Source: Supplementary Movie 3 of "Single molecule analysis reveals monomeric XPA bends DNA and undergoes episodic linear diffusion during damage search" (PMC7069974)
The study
The authors use purified human XPA, a nucleotide excision repair protein, and follow single molecules on DNA by atomic force microscopy and fluorescence microscopy. No cells are filmed.

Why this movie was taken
It belongs to the comparison of full-length XPA in buffers of different ionic strength, on UV-irradiated lambda DNA (20 or 80 J/m2). DNA is suspended as "tightropes" between 5 µm silica beads in a flow cell. His-tagged XPA carries a quantum dot (605 or 705 nm) through an anti-His antibody, so a bright spot reports labelled protein; no DNA stain is described. Single grey panel, oblique 488 nm illumination, recorded at about 10-12.5 frames per second. The printed clock runs 00:00 to 04:59 (min:s). Scale bar 2 µm. Conditions used were standard buffer (100 mM KCl), 150 mM NaCl, or 1 M NaCl exchanged in during recording with about 40 s of flow; which salt and UV dose this file shows is not stated.

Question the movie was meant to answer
How does labelled XPA behave on DNA over time under the salt condition used?

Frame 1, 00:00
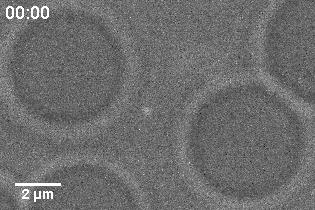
The system is purified human XPA on naked, UV-damaged DNA, with no cell around it. In nucleotide excision repair, XPA helps verify lesions and acts as a scaffold, binding distorted DNA and engaging partners such as RPA and the ERCC1-XPF nuclease. None of those partners is described here, so the assay isolates XPA's own interaction with DNA. Lambda DNA is strung between 5 µm silica beads, which hold it clear of the surface, and a quantum dot reports each labelled XPA.

XPA must find rare lesions among a vast excess of intact base pairs. It could stay at one site, slide in continuous contact with the helix, or make short hops. Salt screens the attraction between its basic surfaces and the phosphate backbone, so raising ionic strength should weaken nonspecific binding and might favour hopping or release, while tight contacts should resist.

At the start, one weak XPA signal sits in the gap between the upper-left and lower-right beads, well clear of both, as expected for protein on a tightrope. The DNA is unstained, so its path is inferred. One frame cannot show whether this XPA is stationary, diffusing or at a lesion, and a lone spot need not be a lone XPA molecule.

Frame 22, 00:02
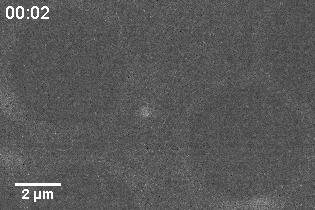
XPA stays bound to the tightrope through these two seconds. Its quantum-dot signal persists at essentially the same site between the beads, with any displacement around 0.1 µm or less, too small to separate from localisation noise and DNA wobble. A freely dissolved protein-quantum dot complex would typically diffuse several micrometres in this time, so XPA is almost certainly held by the DNA.

The absence of clear movement argues against fast sliding during this interval: a diffusion constant near 0.1 µm²/s would typically carry XPA about 0.6 µm along the DNA. Slow diffusion or a pause remains possible. XPA may be resting at a UV lesion, but the lesions are unmarked, and a tight nonspecific contact would look the same. Such brief persistence does not yet reveal how salt affects binding.

The bead outlines fade because the illumination probably changed, so their disappearance says nothing about the tightrope, which evidently still holds XPA in place.

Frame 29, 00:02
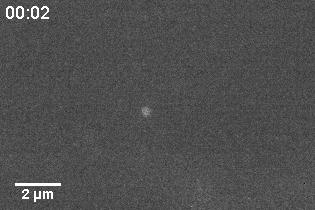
XPA did not visibly change during this fraction of a second: its quantum dot moves by no more than about 0.05 µm, within localisation error and tightrope wobble. At this interval even moderate sliding could be hard to detect, so the pause adds little to the case against diffusion, and the salt response still cannot be judged.

The remaining bead glow has now almost gone while the XPA spot stands out at least as clearly. This supports reading the spot as quantum-dot emission rather than light scattered by the beads, and suggests that the illumination had been changing. No second compact spot is evident on the bead-to-bead path. A broad patch by the lower edge of the lower-right bead fades to a weak haze about 4 µm from XPA, so other labelled complexes are probably already loose in the solution. XPA without a quantum dot, or with one in a dark state, would go unseen.

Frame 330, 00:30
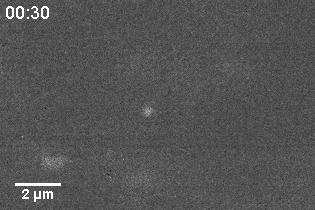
XPA stays at one site on the DNA for about 28 s more: the quantum dot is found again and again within roughly 0.1 µm of where it began, with a scatter of only about 0.03 µm. This is a stronger test than the first two seconds. Even with a diffusion constant of only 0.01 µm²/s, XPA would typically wander about 0.7 µm in this time, so sustained sliding at that rate is unlikely, though movements over a hundred or so base pairs would be hidden. A contact this long-lived fits XPA clamped on a UV lesion or another distorted site, but a tight nonspecific complex remains possible. Roughly twofold changes in brightness are probably quantum-dot fluctuation or focus drift, not protein joining or leaving.

Broad, faint patches come and go away from this site from about 00:04 onward. They are probably labelled XPA or free quantum dots moving through solution out of focus, and none visibly settles on the DNA. Labelled complexes are therefore plentiful around the tightrope, and whether higher salt has arrived yet cannot be told.

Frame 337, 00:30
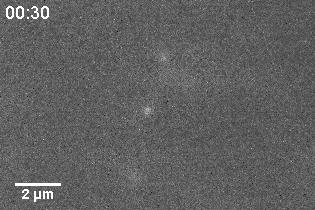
XPA remains bound at the same site on the tightrope, its quantum dot moving by only about 0.03 µm in under a second, which is within localisation error. Meanwhile the complexes in solution redistribute. The broad patch farthest from the bound XPA is gone, a fainter, more compact one appears about 2.5 µm from it, and a weak haze persists near where one lay before.

This turnover is what diffusion would produce: a free XPA-antibody-quantum dot complex can probably travel micrometres, or leave the focal plane, in a few tenths of a second. Flow could add to it, but individual patches cannot be matched between frames, so no drift direction can be read and salt arrival cannot be inferred. The new patch lies off the inferred bead-to-bead DNA path, so it is probably a passing complex rather than a second binding event. The contrast strengthens the case that DNA holds the sharp, immobile XPA, without showing that it sits on a lesion.

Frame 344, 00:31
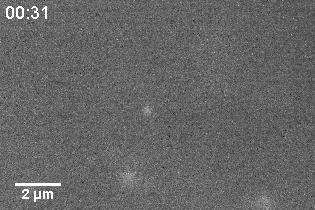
XPA holds its site on the tightrope, with no displacement above about 0.05 µm, while the labelled complexes around it rearrange again. The compact patch that had appeared about 2.5 µm away is gone within a second or less, which supports the reading that it was a passing complex rather than a second XPA binding the DNA. Dissociation after a very brief contact cannot be strictly excluded.

Another broad patch now stands out more clearly about 3 µm from the bound XPA, close to where a faint haze lay before. It may be one complex drifting nearer to focus, one loosely held on something out of focus, or a different complex arriving. A further patch, more than 6 µm away, probably also entered from solution, though it could lie near the lower-right bead. Labelled complexes are therefore still available to bind, yet none visibly joins the bound XPA, and no salt response is evident.

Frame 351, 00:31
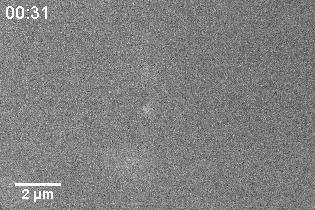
XPA keeps its site on the DNA while the labelled complexes around it continue to exchange. Its quantum dot stays within about 0.05 µm of its earlier position. It stands out less from a now brighter, noisier background, but that background rises across the whole field, so the weaker contrast does not show that XPA is leaving.

The complex about 3 µm from XPA is replaced by a broader, dimmer haze about 2.3 µm away. It has probably diffused roughly 0.7 µm while moving farther out of focus, although a different complex could have taken its place. Either reading weakens my earlier suggestion that it was loosely held on something. The patch toward the lower-right bead is gone, and a very faint one, barely above the noise, may lie about 1.7 µm from XPA, apparently off the inferred DNA path. No new binding is evident, and the salt response remains unreadable.

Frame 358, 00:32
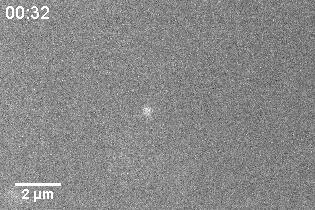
XPA remains held at its site on the DNA, and its quantum dot is now brighter and more compact while moving by no more than about 0.05 µm. This recovery supports the earlier reading that the weaker contrast did not mean XPA was leaving. The quantum dot is probably emitting more steadily, or the tightrope has wobbled back into focus. A second labelled XPA joining at the same site could also raise the signal, but nothing is seen arriving, and a change this size is within the flicker already noted.

The complexes in solution keep exchanging. The haze about 2.3 µm from XPA disperses, a broad one appears briefly on the other side of the field below XPA, and only faint traces are left nearby. Displacements of about 2 µm in a fraction of a second are plausible for free complexes, or different ones may be passing through. None visibly binds the DNA, and no salt effect can be read.

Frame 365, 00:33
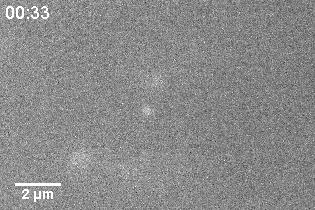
XPA keeps its grip on the same DNA site, with its quantum dot displaced by less than about 0.05 µm, while fresh labelled complexes pass through the surrounding solution. The bound signal has already slipped back from its recent brightening. That favours flicker or a focus change over a second XPA having joined stably.

One diffuse complex now lies about 1.4 µm from the bound XPA and a stronger one about 3.5 µm away, with a fainter haze about 2.7 µm away. All appear to lie off the inferred bead-to-bead path, so they are probably free rather than newly bound. Their breadth, roughly twice that of the bound spot, fits rapid motion as well as defocus: a free complex can probably diffuse about a micrometre during one exposure of about 0.1 s, whereas DNA keeps the bound XPA sharp. Even the nearest is too far away to be contacting the bound XPA, and no salt effect can be read.

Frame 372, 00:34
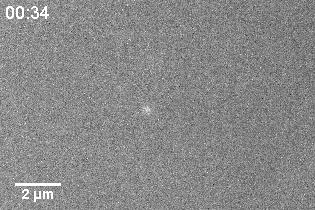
XPA is still held at its DNA site, while the labelled complexes that surrounded it have left the focal volume. Its quantum dot shifts by only about 0.05–0.07 µm, near localisation error and tightrope wobble, and stays compact at similar brightness. All three diffuse complexes seen a moment earlier, including the one about 1.4 µm away, are gone and no clear replacement is visible. This supports the reading that they were free rather than newly bound. They probably diffused away or were carried off by flow; one clear frame does not show that labelled protein has run out.

XPA has now been found at this site over about 34 s. If release were a single random step, a mean lifetime below roughly 10 s would make such survival unlikely. That is one spot, perhaps chosen for its persistence, and several XPA molecules on one quantum dot could prolong binding. The salt effect remains unreadable.

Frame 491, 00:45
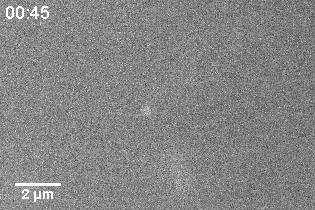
XPA holds the same DNA site for another 11 s, displaced by only about 0.05 µm, while its quantum dot brightens for about 4 s (roughly 00:35 to 00:39), dims sharply by 00:42 and partly recovers by 00:45. A second labelled XPA joining and leaving could explain the bright phase. The later dip and recovery at an unchanged position fit fluctuating quantum-dot emission or tightrope wobble in focus more simply, so the dimming is no evidence that XPA is letting go.

By 45 s, even a diffusion constant of 0.001 µm²/s would typically have carried XPA about 0.3 µm, so this tightens the limit on sliding. Local movement over a few hundred base pairs remains hidden.

Labelled complexes return to the surrounding solution, so the clear moment at 00:34 was not depletion. They appear on different sides of XPA, the latest about 3 µm away and smeared, probably by motion and defocus. None settles on the DNA, and no salt-induced release is evident.

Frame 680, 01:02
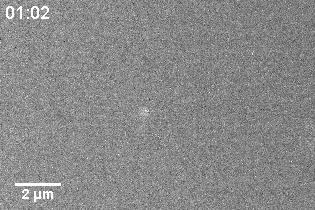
XPA keeps its site while its label weakens, flickers out for a moment and comes back, and then its hold seems to loosen. The label is clear until just before 00:53 and is still found at the same place, weakly and intermittently, until about 00:55. It is at most a trace from 00:56 to 00:57 and is distinct again by 00:58, within about 0.1 µm of the old site. A gap of only two or three seconds, ending at the same place, is most simply XPA staying bound while its quantum dot dimmed or went dark. Replacement by another complex at a preferred site is possible but less likely.

From 00:59 the label no longer sits still. It shifts back and forth along the DNA by 0.15 to 0.3 µm, with a scatter near 0.1 µm compared with 0.03 µm before the dimming, which is more than localisation error explains. XPA may therefore be starting to move over several hundred base pairs. The tightrope also drifts sideways by about 0.1 µm, so some mechanical disturbance accompanies the change.

Labelled complexes thin out in the solution during this interval. That is what washing in new buffer would do, although the exchange itself is not visible.

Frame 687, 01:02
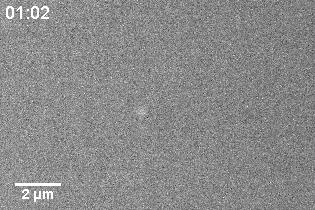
XPA is still on the DNA within about a quarter of a micrometre of its long-held site, but it is no longer fixed there. Its quantum dot is slightly dimmer, and its centre moves roughly 0.1 µm nearer the upper-left bead, about 300-400 base pairs if this is travel along the helix. A single step of this size on a weak signal could be error or tightrope wobble. It continues the back-and-forth shifts seen since 00:59, however, and those run mainly along the DNA, so a loosening contact is now more likely than noise alone.

The label has stayed detectable since 00:58, so the return after the brief dark gap was more than one passing complex crossing the site. That favours a DNA-bound molecule, most simply the original XPA. No free complex stands out in the surrounding solution, in keeping with the thinning of labelled complexes over the preceding seconds. Loosening together with clearance of free protein is what a buffer exchange would produce, but the salt itself is not reported by anything in the frame.

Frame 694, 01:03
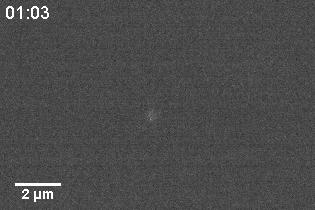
XPA comes free of its site and moves along the DNA: within about a second it travels in two successive steps, roughly 0.2 µm then 0.25 µm, toward the lower-right bead. The total of about 0.45 µm is some 1,300 base pairs, more than ten times the scatter while it was fixed. The sideways part of the shift is only about 0.05 µm, so XPA is probably sliding or hopping along the tightrope and the tightrope itself is not simply being swung aside. A slower sideways drift, near 0.1 µm since about 00:57, goes on alongside.

The background falls abruptly at the same moment. The noise drops about threefold while the label loses much less of its brightness, so extra light that had reached the camera since about 00:30 has probably been switched off or shut out; a change of display scaling would have shrunk both alike. That bright period lasted about 33 s, close to the 40 s of flow used to exchange buffer, and free complexes became scarcer during it. Salt may therefore have been washed in over this time and loosened XPA's contact, but this is inference from timing.

A faint complex about 4 µm away appears and vanishes, probably free.

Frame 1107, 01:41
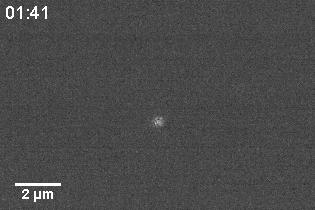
XPA now races back and forth along the DNA, a complete change from its long immobile phase. Within four seconds of 01:03 it has been about 0.9 µm toward the lower-right bead, back past its old site to some 0.4 µm on the upper-left side, and out again to nearly 1.3 µm. It goes on covering a stretch of about 2.2 µm, or 6,500 base pairs. In half a second it typically moves about 0.5 µm and sometimes 1.5 µm. Allowing for the limited stretch, this implies a diffusion constant near 1 µm²/s (about 0.6-1.5), at least ten thousand times the limit set while XPA was fixed.

All positions fall on one line from upper-left to lower-right with only about 0.04 µm of sideways scatter, and the direction reverses every second or so. That is diffusion confined to the tightrope, not flow drag or DNA sway. The sideways drift of the DNA stops by about 01:07, near 0.2 µm.

Free complexes have almost gone from the solution, so repeated replacement by new molecules is unlikely. A faint label about 4 µm from XPA's old site shows at 01:15 and 01:39. XPA has escaped a tight contact; higher salt would do this, though the buffer is not shown.

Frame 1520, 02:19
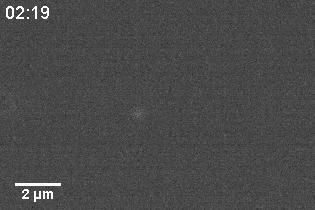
XPA keeps diffusing rapidly along the tightrope, within limits. It crosses most of the same 2.2 µm stretch about nine times between 01:41 and 02:19, from some 0.35 µm on the upper-left side of its original site to about 1.8 µm on the lower-right side. Its mean squared displacement stops growing after about two seconds, as expected when a fast walker keeps meeting the ends of its run. The movement between neighbouring instants again implies roughly 1 µm²/s.

The lower-right limit lies at the edge of that bead, where free DNA ends, so the bead probably stops XPA. The upper-left limit falls more than 1 µm short of its bead, with nothing visible there. Another protein without a working label, or a change in the DNA's path, could turn XPA back. The fact that XPA stays visible almost throughout argues against long spells out of sight beyond it.

XPA crosses its original site about a dozen times without being held. Free complexes remain very rare, which supports one persistent molecule. Its label is faint near the lower-right end, but it returns each time, so dimming there does not show release.

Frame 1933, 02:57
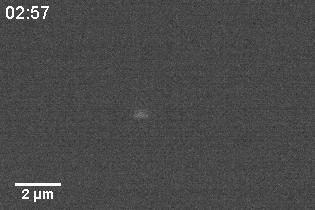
XPA goes on sweeping the same stretch of DNA in both directions, too loosely to be caught where it was once held. Between 02:19 and 02:57 it makes about eight long traverses and crosses the original site about thirteen times, and it is gone again by the next look half a second later. The tight contact of the first minute is therefore not re-established. One faint sighting, at 02:29, reaches about 0.6 µm beyond the original site on the upper-left side, so the limit on that side is probably not perfectly sharp.

The motion implies about 1 µm²/s. A quantum-dot-labelled protein that follows the helical groove, turning as it goes, was predicted to diffuse no faster than about 0.02 µm²/s in another tightrope study [PMC3936710]. XPA here moves some fortyfold faster, so it probably does not track the groove. It may make many short hops, or glide with a loosened grip. Screening by salt favours hopping [PMC4742970], and higher salt would also explain the failed recapture, but neither buffer nor lesions can be seen.

The label is stretched along the DNA in many frames, as expected if XPA moves about 0.3-0.4 µm within one exposure.

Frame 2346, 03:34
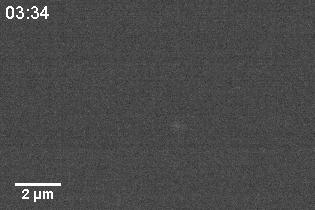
XPA stays fast and shows no preferred stopping place. From 02:57 to 03:34 it again ranges from about 0.3 µm on the upper-left side of its original site to 1.8 µm on the lower-right, with some eight long traverses and about twelve passes over the original site. Its quietest spell, around 03:18, keeps it within half a micrometre for about three to four seconds, no longer than free diffusion at this speed produces by chance. Lesions or favoured sequences are thus not visibly slowing it. The movement implies about 0.7 µm²/s, within error of before.

The label is often stretched along the DNA, which this speed explains without invoking special bursts. Its brightest moment, at 03:15, comes while XPA is still moving, so a good focus or a bright phase of the quantum dot is more likely than a firmer hold.

A weak label about 2 µm off the DNA line, near 03:08, 03:15, 03:21 and 03:27, returns to the place where one showed around 01:15 and 01:39. It is probably a labelled complex held on something else, dark or out of focus for much of the time, and not a series of free ones.

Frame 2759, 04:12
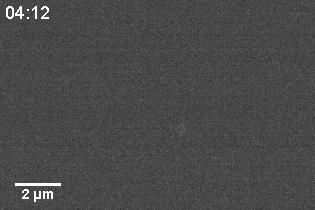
XPA continues to move rapidly along the tightrope but spends this interval toward the lower-right. From 03:34 to 04:12 it makes six long traverses between about 0.05 and 1.8 µm on that side of its original site, and it is not clearly seen on the upper-left side at all, although it had been there repeatedly in every earlier interval of fast motion. Given how quickly XPA covers its run, this is probably more than chance. An unlabelled protein that had bound or shifted could shorten the run, or some brief visits may be hidden when the label is faint. Steps are as large as before, and the implied diffusion constant, near 0.8 µm²/s, is unchanged, so XPA is not slowed or recaptured.

The label is dim from about 03:58 to 04:12 and is lost in a few single frames, yet it reappears on the same line within a second or so. Quantum-dot fluctuation or defocus explains this more simply than departure, because almost no free complexes remain to replace XPA.

The weak patch off the DNA at 04:05-04:06 lies where earlier ones did, so it is probably the same weakly visible held complex.

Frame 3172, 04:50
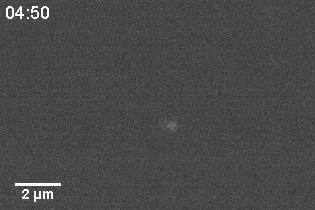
XPA again uses the whole of its run, so the bias toward the lower-right was temporary. From 04:12 to 04:50 it moves between about 0.4 µm on the upper-left side of the original site and 1.75 µm on the lower-right, with some eight long traverses and about a dozen passes over the original site. It is found in every frame examined half a second apart. The implied diffusion constant stays near 0.8 µm²/s, so its mobility has neither risen nor fallen since the change at 01:03.

Sideways scatter is only about 0.03 µm, strongly supporting motion confined to DNA. XPA's label tends to be brightest toward the middle of the run and dims to about half or less at both ends, most strongly by the lower-right bead, which suggests that the DNA passes through the focal plane at an angle or in a curve. Brightness also differs between visits to the same place, so quantum-dot fluctuation contributes.

After about a minute fixed, XPA has now stayed mobile on DNA for more than three and a half minutes with almost no free complexes about. Salt-loosened contact that stops short of release would fit, but the buffer is not stated.

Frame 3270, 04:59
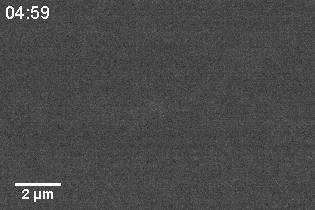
XPA keeps diffusing along the DNA to the last second. It reaches the lower-right end of its run at about 04:52, crosses some 1.8 µm (over 5,000 base pairs) to the upper-left end by 04:53.5, and then works back. Such a crossing is ordinary at about 0.8 µm²/s, so no special hop or faster phase is needed. From 04:53 to 04:58 it ranges over about 1 µm, between 0.4 µm on the upper-left side of its original site and nearly 0.6 µm on the other, so it is not pausing on a tighter contact.

The label is clear and on the line at 04:58. In the final frame examined only a barely detectable trace remains, about half a micrometre off the line XPA had followed, which is probably noise or a passing complex. Single frames without a clear label occurred before and were followed by XPA's return, so one such frame at the end does not show release.

XPA thus went from about a minute of fixation to sustained, fast, one-dimensional motion. The change followed clearance of free complexes from the solution, consistent with a salt wash loosening its contact, though the movie alone cannot attribute it to salt.

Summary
Purified XPA helps verify lesions in nucleotide excision repair. Here single quantum-dot-labelled XPA is watched on UV-damaged DNA strung between beads, without repair partners. To find rare lesions, XPA must balance tight local contact against movement along the helix.

From 00:00 to about 00:55, XPA stayed within roughly 0.1 µm of one site, while unbound complexes came and went in solution from the first seconds. Extra background light from about 00:30 to 01:03 spans a period in which free complexes thinned out; afterwards they were rare. XPA's label was lost for two or three seconds near 00:56 and returned at the same site, probably after a dark or dim state. Small shifts along the DNA began at about 00:59, with a 0.2 µm sideways drift of the tightrope.

From 01:03 to the end XPA moved rapidly back and forth along one line about 2.2 µm (6,500 base pairs) long, typically 0.5 µm in half a second. This implies roughly 0.7-1 µm²/s. It was still mobile on the DNA at 04:58.

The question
Largely answered for this spot, but not for the cause. Labelled XPA was fixed for about a minute (00:00, 00:31, 00:45), then diffused in both directions along the tightrope for nearly four minutes. It already crossed more than 1.5 µm within a few seconds at 01:05-01:08, and did so repeatedly until 04:53. Sideways scatter of about 0.03 µm and constant reversals show one-dimensional diffusion, not flow.

The switch came as a roughly 33 s bright period ended and free complexes had been cleared, close to the 40 s flow used to change buffer. Salt washed in from about 00:30 is therefore a probable cause: it loosened XPA's contact without releasing it. The file does not name the buffer, and this is one spot.

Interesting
1. XPA lost the ability to be caught. After 01:03 it crossed its original site about sixty times and was never found there in two successive looks half a second apart. In the companion Movie 1, whose conditions are also not stated, XPA repeatedly stopped at one same place between moving episodes, in line with the damage-dependent pausing reported for XPA [PMC8602339]. Weakened recognition is likely, though the first site may not be a lesion. Confidence is moderate. Lowering the salt again, on DNA with mapped lesions, would test for recapture.

2. XPA moved some fortyfold faster than predicted for a quantum-dot-labelled protein that turns with the helix [PMC3936710], and well above the few hundredths of a µm²/s seen in Movie 1's moving episodes. Hopping or a very loose glide is likely. Confidence is moderate to high for the speed, moderate for the mechanism. A salt series and labels of different sizes would separate hopping from sliding.

3. XPA's run ended at the lower-right bead, but on the other side more than 1 µm short of the upper-left bead, where nothing is visible. An unlabelled protein may block it; if so, XPA seldom passes obstacles even when mobile. Confidence is low. Two-colour labelling would show a blocker. Several XPA molecules on one quantum dot could also explain why it stayed bound so long, and monovalent labels would test that.

